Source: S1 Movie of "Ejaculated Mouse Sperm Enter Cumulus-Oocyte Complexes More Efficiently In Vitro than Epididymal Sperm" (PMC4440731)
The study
The authors compare mouse sperm flushed from the uterus within 30 min of mating (ejaculated, exposed to male accessory gland secretions) with sperm taken directly from the cauda epididymis (not exposed to them). Both are incubated in capacitating medium and compared for swimming, acrosome status, protein tyrosine phosphorylation and entry into cumulus-oocyte complexes.

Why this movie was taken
It is part of the first look at swimming behaviour. It shows ejaculated sperm from CD1 mice, apparently shortly after collection, in BSA-containing medium between a glass slide and coverslip (chamber about 20 µm deep). The glass is apparently uncoated. Single panel, grey-scale, no fluorescent marker; the methods describe a 10x negative phase contrast objective and video recording at 60 frames/s. The printed clock runs from 12:10:13:04 to 12:10:18:08, about 5 s. No scale bar. Exact incubation time is not stated in the caption.

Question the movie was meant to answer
How do ejaculated sperm move and behave in the slide chamber, and how do their heads and flagella behave over a few seconds?

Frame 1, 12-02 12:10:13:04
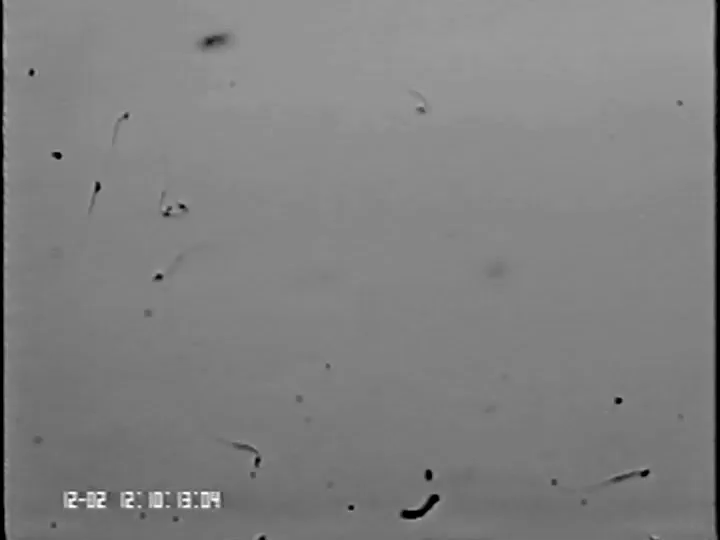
These are mouse sperm that have passed through ejaculation, so accessory gland secretions, notably from the seminal vesicle, have contacted their surface. Each has a hooked head carrying the acrosome and nucleus, a mitochondria-rich midpiece and a long, thin principal piece. From other work, dynein motors slide the axonemal microtubules to bend the flagellum, using ATP from mitochondria and from glycolysis along the principal piece. Bicarbonate raises cAMP and starts PKA signalling, calcium entry through CatSper deepens the bends, and albumin draws cholesterol from the membrane during capacitation. The seminal vesicle protein SVS2 keeps cholesterol in the membrane and so holds back capacitation (PMC6769479), and seminal proteins may alter how the head sticks to surfaces. The movie asks whether these cells swim freely or are held by their heads to uncoated glass, and how their flagella beat.

At this moment the sperm are sparse and mostly separate, and they point in different directions, with no common alignment. Several flagella form shallow arcs, while one cell is sharply angled just behind its head, which could be a strong active bend or a fixed kink. Distal tails fade, probably because they are thin, moving or out of focus. Most of the compact dark bodies without tails are dirt in the light path rather than cells. One frame cannot separate swimming, tethered and immotile sperm.

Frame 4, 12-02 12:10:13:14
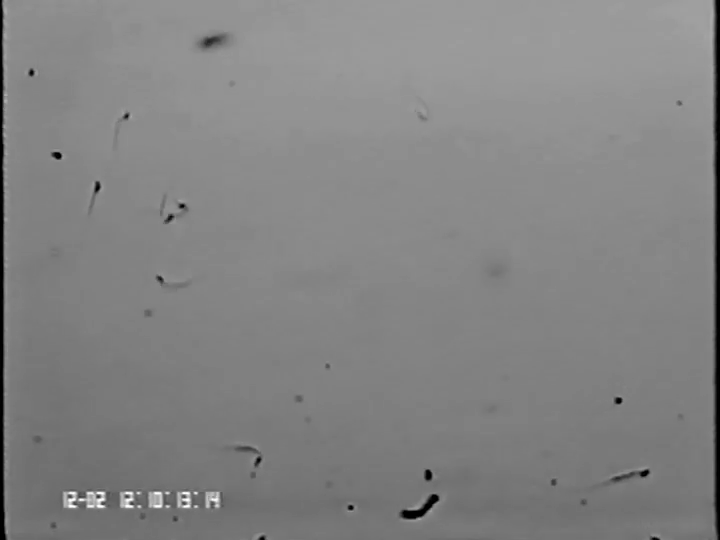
At least one sperm is clearly motile yet makes no headway. Its flagellum swings from a long, extended, gently arched course into a tight V-shaped bend of the opposite curvature behind the head, then eases into a shallow arc on that same side, all within a tenth of a second. Its head turns but stays almost in place. That speed and the change of curvature fit dynein-driven bending, with activity probably alternating between opposite sides of the axoneme. The head may be stuck to the uncoated glass, although this is too short to rule out inefficient free swimming.

In the close pair, one head swings while its neighbour holds position, so the turning is not bulk flow. The sharply angled sperm keeps its bend near the head as the tail beyond shifts slightly, which favours a persistent bend over a passing wave. Another sperm shifts slightly headward and fades, probably moving out of focus. The two sperm nearest the left edge barely change and could be immotile or weakly beating.

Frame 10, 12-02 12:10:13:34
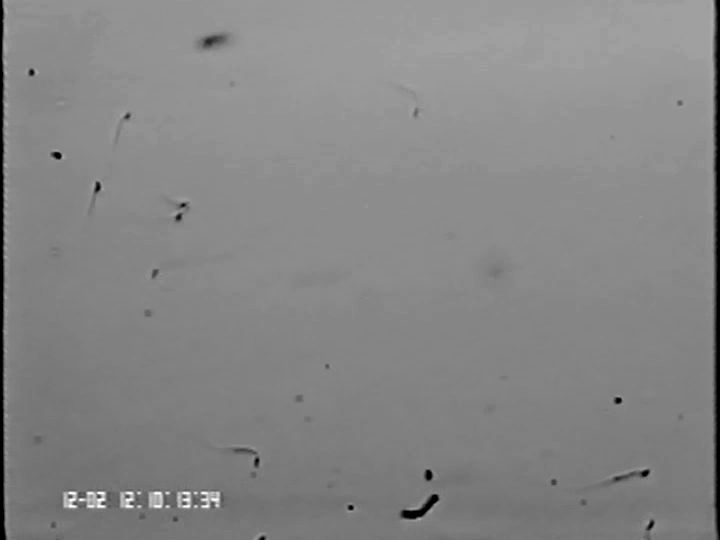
The sharply angled sperm has an active flagellum, not a fixed kink as I earlier favoured: its proximal tail straightens almost into line with the head, then bends sharply again within about a tenth of a second. Its head pivots but stays at the same spot, so the bending power goes into turning rather than progress. A rapid switch in which axonemal dyneins are active could produce this.

The tethered-looking sperm below the close pair repeats its sequence, reversing curvature, folding into a V or hook, then extending, which suggests a sustained beat of several cycles per second. In the pair, one head swings away and back while its neighbour stays put. The faded upper sperm reappears near its former position with a curved tail, so it had not swum off; rolling or tilting probably hid it. Repeated return without net travel strengthens the case for head attachment to glass, though adhesion is not seen directly. The two left-edge sperm remain essentially still.

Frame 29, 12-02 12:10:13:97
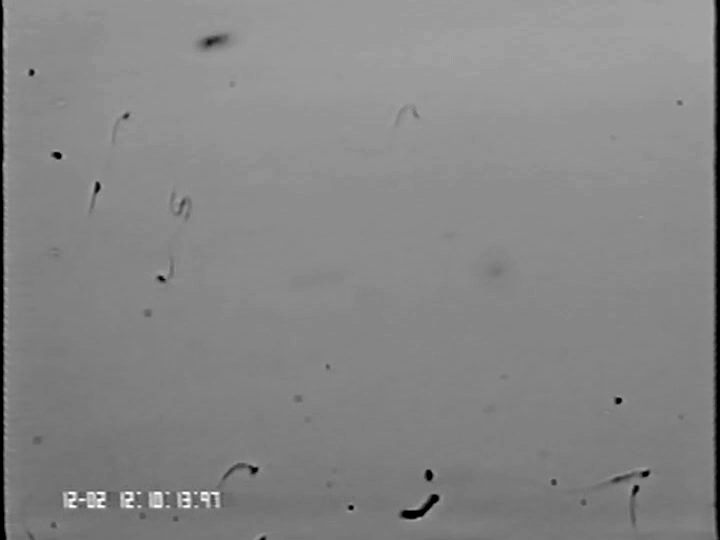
One sperm now swims freely: it comes in from outside the field near a still sperm and advances head first by about four head lengths, its tail trailing and bending. It closes on that almost motionless neighbour. This cell turns its beat into thrust, so the ejaculated sperm here are a mixture of progressive, held and barely moving cells, and the medium and chamber do allow swimming. At the opposite corner another flagellum beats into view and swings round, its head apparently just outside the field.

The sharply angled sperm holds its bend, straightens within about a tenth of a second, then refolds almost as quickly and deepens the fold into an arch on the same side. Repeated bending toward one side suggests an asymmetric beat, perhaps calcium-biased, although tethering could also skew it. The sperm below the pair keeps bending into a hook around a head that shifts only slightly, probably pivoting on a loose attachment.

In the close pair, the steadier cell now changes too. Both heads lose their compact outline as curled flagella form an S, so I would no longer call it stationary; rolling, or pulling by its neighbour, is possible.

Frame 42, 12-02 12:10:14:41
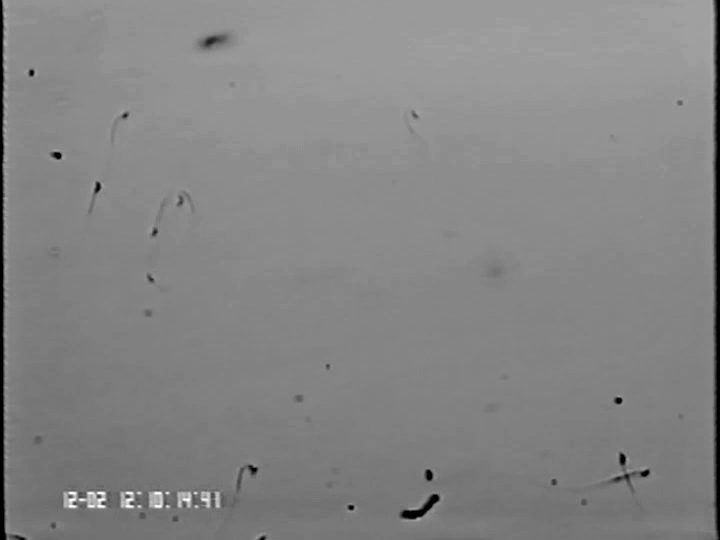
The free swimmer drives its head across the nearly still sperm it had been approaching, curving its flagellum to one side and then straightening, and by about 14:24 its head has passed over that cell. Its advance then almost stops: for the rest of the interval the head mainly swings sideways while the tail trails across the neighbour. The neighbour is not dragged along, which fits its being stuck or immotile. The swimmer may be touching it or the glass, or may only be turning.

The close pair uncoils. One head swings outward from the tangle by several head lengths, its flagellum extended behind it, while the other remains under an arched tail. This could be partial release or another wide swing around a loose attachment.

The sharply angled sperm stays folded for most of the interval, then twice straightens and refolds to the same side within about a quarter of a second, reinforcing an asymmetric beat. The sperm below the pair and the faint upper one also change curvature around heads that make no headway, so active dynein does not guarantee progress. The flagellum at the far corner swings down toward the field edge, as if it too turns about a held head.

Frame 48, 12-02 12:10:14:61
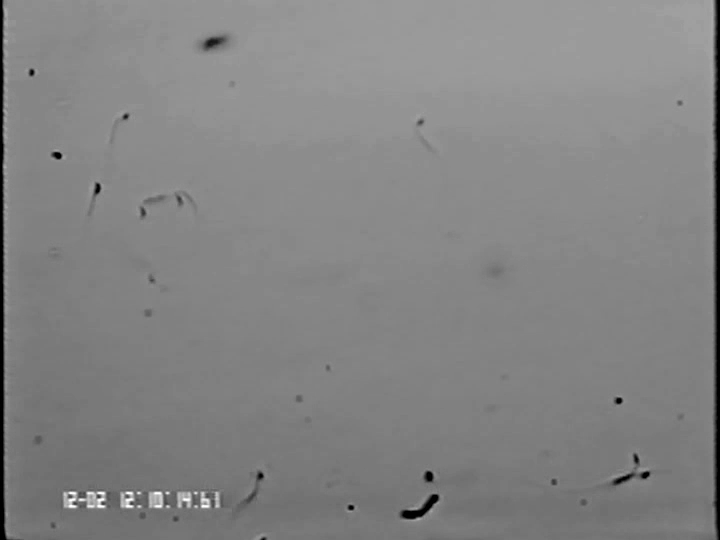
The free swimmer is still stalled where it crosses its still neighbour. Its head swivels and shifts only about one head length, and its tail sweeps from trailing behind to folding alongside the other cell. The neighbour's head does not move. The swimmer may have snagged on the neighbour or touched the glass, though a brief turn is also possible.

In the close pair, the outer sperm swings its head farther outward by about two head lengths, with small nods, while the far end of its visible flagellum stays near the neighbour's steady head. Its tail may therefore be the held part, against the neighbour or the glass, although it could also simply lie across that cell.

The sharply angled sperm opens, refolds and opens again within 0.2 s, now curving weakly to the opposite side, so its beat is strongly asymmetric but not strictly one-sided. The sperm below the pair completes a similar fold-and-extend cycle, suggesting roughly 6 beats per second.

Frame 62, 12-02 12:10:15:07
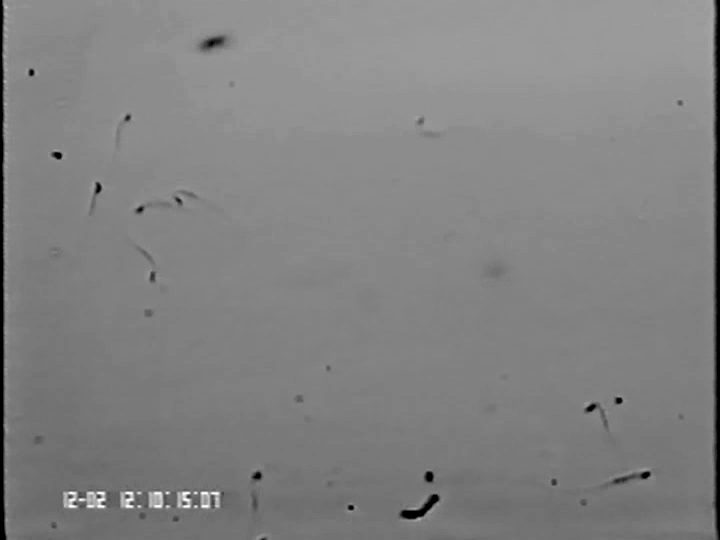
The free swimmer breaks away from its still neighbour and regains headway, so its stall was a brief snag or a turn, not lasting adhesion. Its flagellum hooks one way, opens into a gentle S as the head makes its largest advance, then bends sharply to the opposite side while progress slows. Deep bends on both sides thus steer the head in wide swings, with most thrust gained as one bend gives way to the next. The neighbour's head and tail hold position throughout, favouring an immotile cell stuck to the glass.

In the close pair, the outer head has come to rest about four head lengths from its neighbour's and now stays within roughly one head length of that spot while its flagellum flexes toward the neighbour. A hold on the head therefore fits better than a hold on the tail, and this cell may have been caught, or caught again, as it swung outward. The faint upper sperm folds its flagellum and keeps it bent without advancing. The once sharply angled sperm beats mostly near straight now, with two quick shallow hooks and a brief bow the other way, so its strong one-sided bending was not a fixed property. These sperm remain in place despite active axonemes, so being held, not lack of beating, probably limits them.

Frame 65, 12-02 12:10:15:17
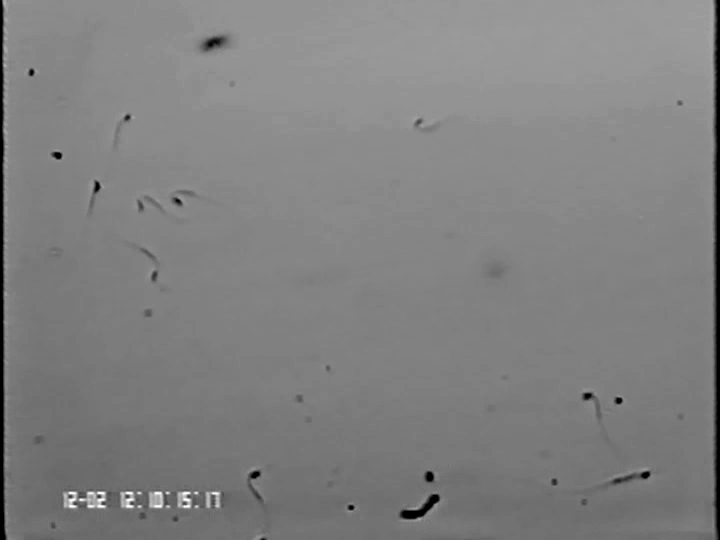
The free swimmer spends this tenth of a second mostly steering. From a deep bend behind the head, its flagellum straightens until head and tail line up, and the head swivels through a large angle. The bend then re-forms toward the same side in a few hundredths of a second. The cell gains only about one head length, so this unbending and rebending mainly rotates the head. Dynein activity is probably stronger on one side of the axoneme for this beat, although a roll of the cell could look similar.

In the close pair, the outer sperm arches its tail and sweeps it down past the neighbour's head while its own head pivots almost in place. The tail moves clear of the neighbour, so it is not pinned there, and a weak head attachment becomes more likely.

The formerly sharply angled sperm bows its flagellum, and the faint upper one opens from a tight fold into a hook. Neither advances, so they still bend actively without making headway.

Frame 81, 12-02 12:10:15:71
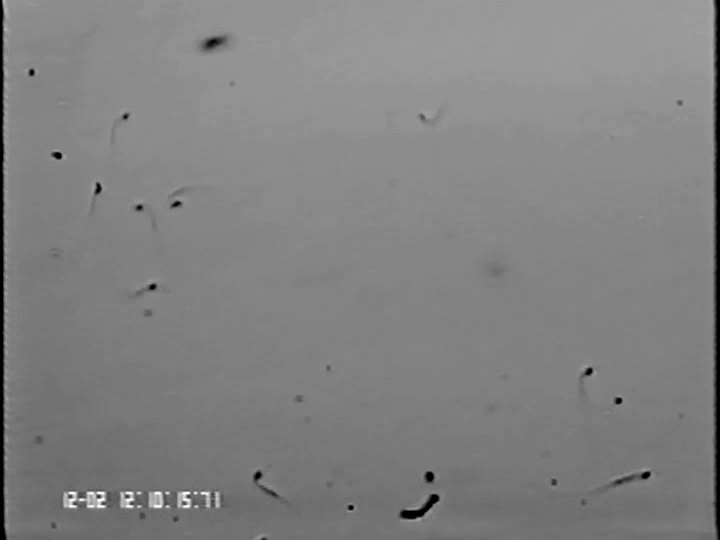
The sperm below the close pair keeps its head at one spot while its flagellum swings round it, from trailing up toward the pair to lying sideways and slightly away from them. It alternates between near-straight and bent behind the head several times in this half second, so dyneins keep bending a flagellum whose thrust becomes rotation. Its head looks narrow when bent and compact when straight, probably because it tilts on a loose contact with the glass.

In the close pair, the outer head still holds its place while its tail swings from pointing toward the neighbour to lying at right angles to it, again favouring head attachment.

The free swimmer gains two or three head lengths early, then makes almost no headway for the last quarter second although its flagellum still changes curvature. It may have touched the glass, but a turning phase is equally possible. Its former neighbour remains still.

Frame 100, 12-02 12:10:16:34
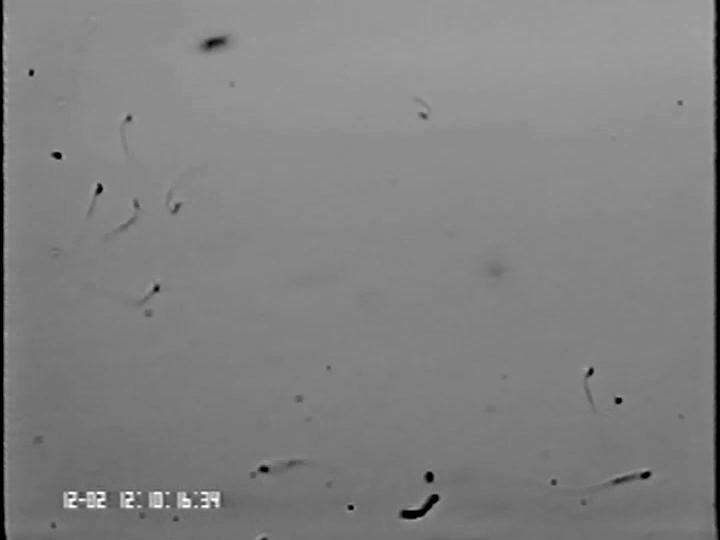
The former free swimmer has lost its progress and now behaves like the held cells. Its flagellum stays hooked at first, then straightens, hooks, straightens and hooks again to the same side, ending in a shallow curve, yet its head stays at one spot for the whole 0.6 s. Added to the stall just before, this favours capture of the head by the glass over a turning phase, so motile sperm can probably join the tethered group within seconds. Adhesion itself is not seen.

The sharply angled sperm holds its bend for about 0.3 s, then sweeps its tail round, hooks and straightens within a similar time, pivoting its head into line. A long hold followed by quick release again suggests uneven dynein switching.

In the close pair, one tail swings steadily round its head to point away from the neighbour, whose arched tail also rises, so both cells rotate about nearly fixed heads. The uppermost left-edge sperm slowly straightens its tail, so it beats weakly rather than being immotile; the other left-edge cell stays almost still.

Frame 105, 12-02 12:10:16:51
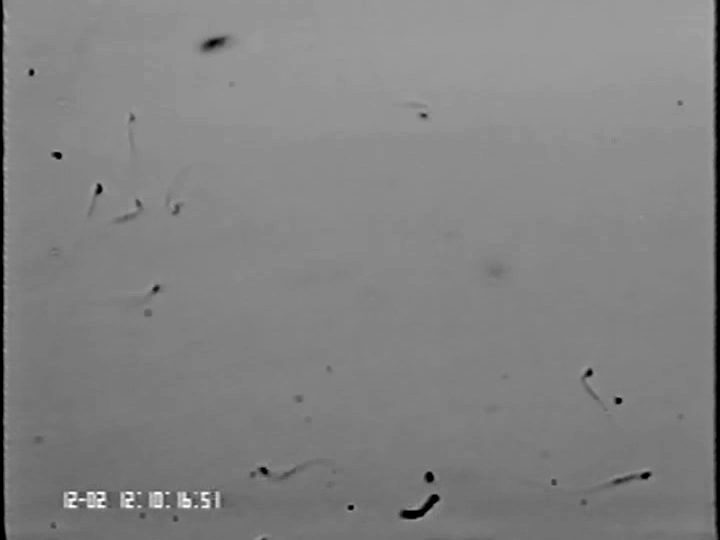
The sperm below the close pair completes one full beat and returns almost to its starting posture in 0.17 s, matching my earlier estimate of about six beats per second. It folds from near-straight into a tight arch within 0.07 s, holds that briefly, then straightens with its head in the same spot. While it is folded, the head end fades as the arched segment behind it darkens, so the head probably tilts on a loose anchor.

The sharply angled sperm hooks behind its head in 0.07 s, releases in about 0.03 s and starts to rebend the same way, consistent with its asymmetric beat.

The former free swimmer deepens and then keeps a hook without moving its head away. Its stall has now lasted about a second, which strengthens the case for capture by the glass, although adhesion remains inferred.

In the close pair, one sperm hooks and partly reopens while the other barely changes, so the two do not beat in step. The lower left-edge cell and the swimmer's old neighbour stay still.

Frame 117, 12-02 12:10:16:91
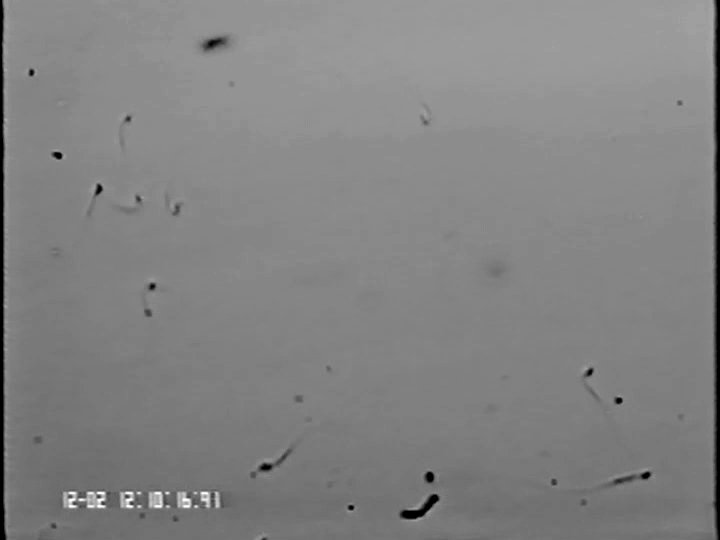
No sperm makes headway in this interval, although most flagella still beat, so their work goes into turning heads that look anchored. The sperm below the close pair arches behind its head twice, about 0.17 s apart, opening in between, which again supports a rate of about six beats per second. With each cycle its tail swings from lying sideways to pointing away from the pair, while its head wobbles by about a head length, as on a loose contact.

The sharply angled sperm opens, folds into a V, bows weakly the opposite way, then refolds to the first side and straightens. Its tail axis swings with it, so unequal bends probably turn the cell instead of driving it forward.

The former free swimmer briefly opens its hook and re-forms it within about 0.1 s without escaping. Its stall now exceeds a second, making glass capture more likely than a turn. The faint upper sperm, whose hooked tail has turned through about one full circle since the start, now swings it back the other way over its head, so a held cell can reverse its direction of turning. The uppermost left-edge sperm bends slightly. The lower left-edge cell and the swimmer's old neighbour remain still.

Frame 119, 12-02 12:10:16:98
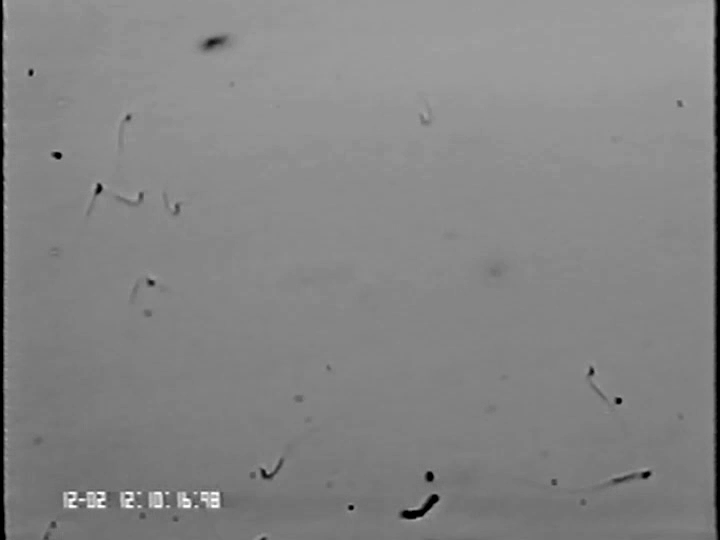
Within 0.07 s, several sperm bend their flagella again while their heads stay put, so axonemal work still goes into folding and pivoting rather than travel. The sharply angled sperm goes from head and tail nearly in line to a tight V just behind the head. The more distal flagellum keeps its direction while the head end swivels, so the bend forms mainly in the midpiece region. This repeats its quick fold toward a hook, probably from a burst of dynein activity on one side of the axoneme.

The sperm below the close pair arches its tail outward, its head shifting by less than a head length, as expected on a loose anchor. In the pair, one sperm deepens a shallow curve into a hook while its neighbour, already hooked, changes little, so they remain out of step. The former free swimmer flexes slightly without escaping, consistent with capture. The lower left-edge cell and the swimmer's old neighbour stay still.

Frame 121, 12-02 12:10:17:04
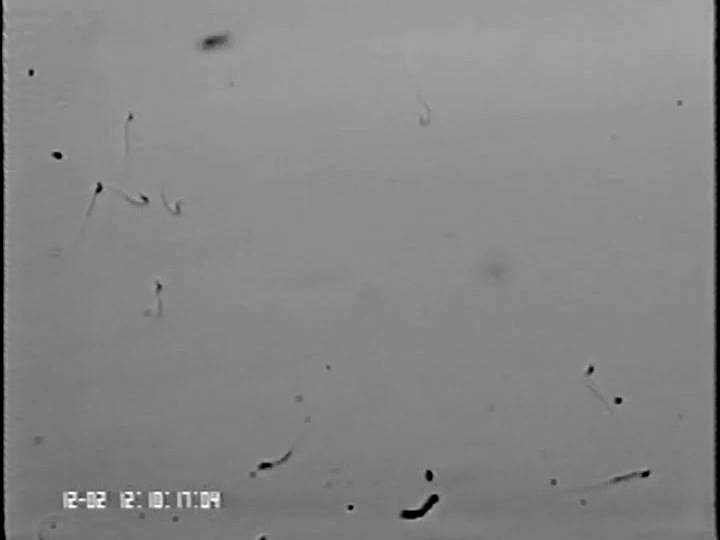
Two tethered-looking sperm release their bends within 0.06 s, the reverse of the folding just seen. The sharply angled sperm opens its V until head and midpiece are almost in line. A shallow curve toward the same side remains farther down its flagellum, so the bend may be travelling tailward as dynein activity near the head switches off or changes sides, although passive elastic recoil probably helps. The head swivels but stays in place.

The sperm below the close pair straightens from its outward arch, and its tail now points directly away from the pair. Its head shifts by about one head length and looks narrower, as before when it pivoted and tilted, which again fits a loose anchor rather than a rigid bond.

In the pair, one sperm tightens its hook while the other stays hooked, so bends form in one cell as they relax in others. The former free swimmer still gains no ground, and its old neighbour and the lower left-edge cell remain still.

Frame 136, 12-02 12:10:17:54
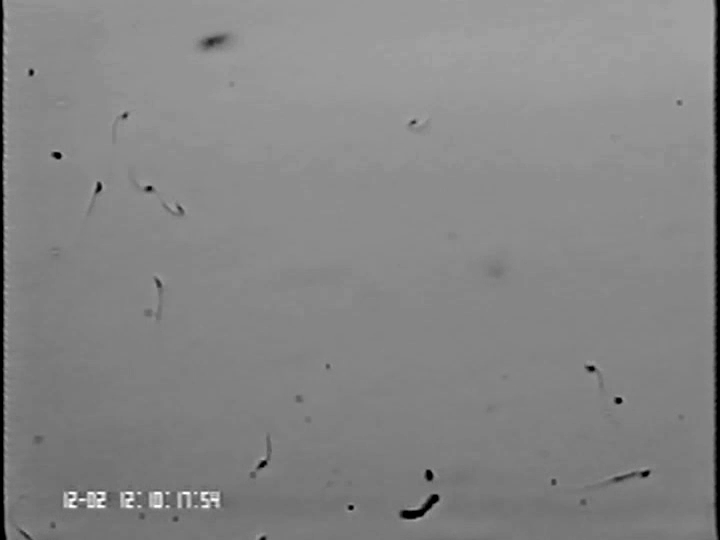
Unequal bending now turns an anchored sperm. The sharply angled cell hooks to the same side four or five times, opening in between roughly every 0.13 s and most deeply folded near the end. Meanwhile its trailing flagellum swings through several tens of degrees around a head that barely moves. With thrust blocked, stronger bends to one side probably leave a net torque, and an attachment that permits this much turning is probably a pivot.

The former free swimmer folds behind its head, straightens, then hooks to the opposite side from before, still without advancing. Its dominant bend has therefore changed sides, through a switch in dynein activity or a roll about a loose contact. Its stall has lasted about two seconds, further favouring capture. The sperm below the close pair folds twice to one side, then bows the opposite way, again in place.

In the pair, one tail swings upward as its hook opens, its head creeping by about one head length, while its neighbour stays hooked. The faint upper sperm opens and refolds as it keeps turning in its reversed direction. The uppermost left-edge cell bends weakly; the lower one and the swimmer's old neighbour remain still. The flagellum at the far corner has returned and sweeps round in nearly the same course as about 3.5 s earlier, so it probably belongs to another active sperm turning about a head held outside the field.

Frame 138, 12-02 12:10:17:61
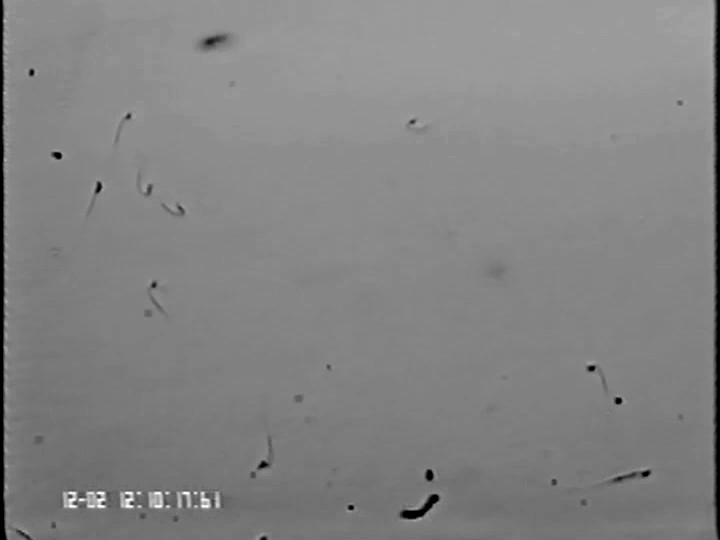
The sperm below the close pair reverses its bend within 0.07 s while its head moves by less than a head length. Its flagellum goes from a shallow bow to one side to a sharper bend the other way just behind the head. That is about half of its usual beat period, so the dominant dynein activity has probably switched to the opposite side of the axoneme. The head changes from a narrow to a compact outline, which again suggests tilting on a loose contact.

In the pair, one sperm folds from an open curve into a tight hook while its already hooked neighbour barely changes, so they still beat out of step. The sharply angled sperm slightly deepens its usual one-sided bend. The former free swimmer stays hooked in place, consistent with capture, and the faint upper sperm partly opens its curve. The lower left-edge cell and the swimmer's old neighbour remain still. The flagellum projecting at the far corner tilts further toward the field edge, continuing its turn.

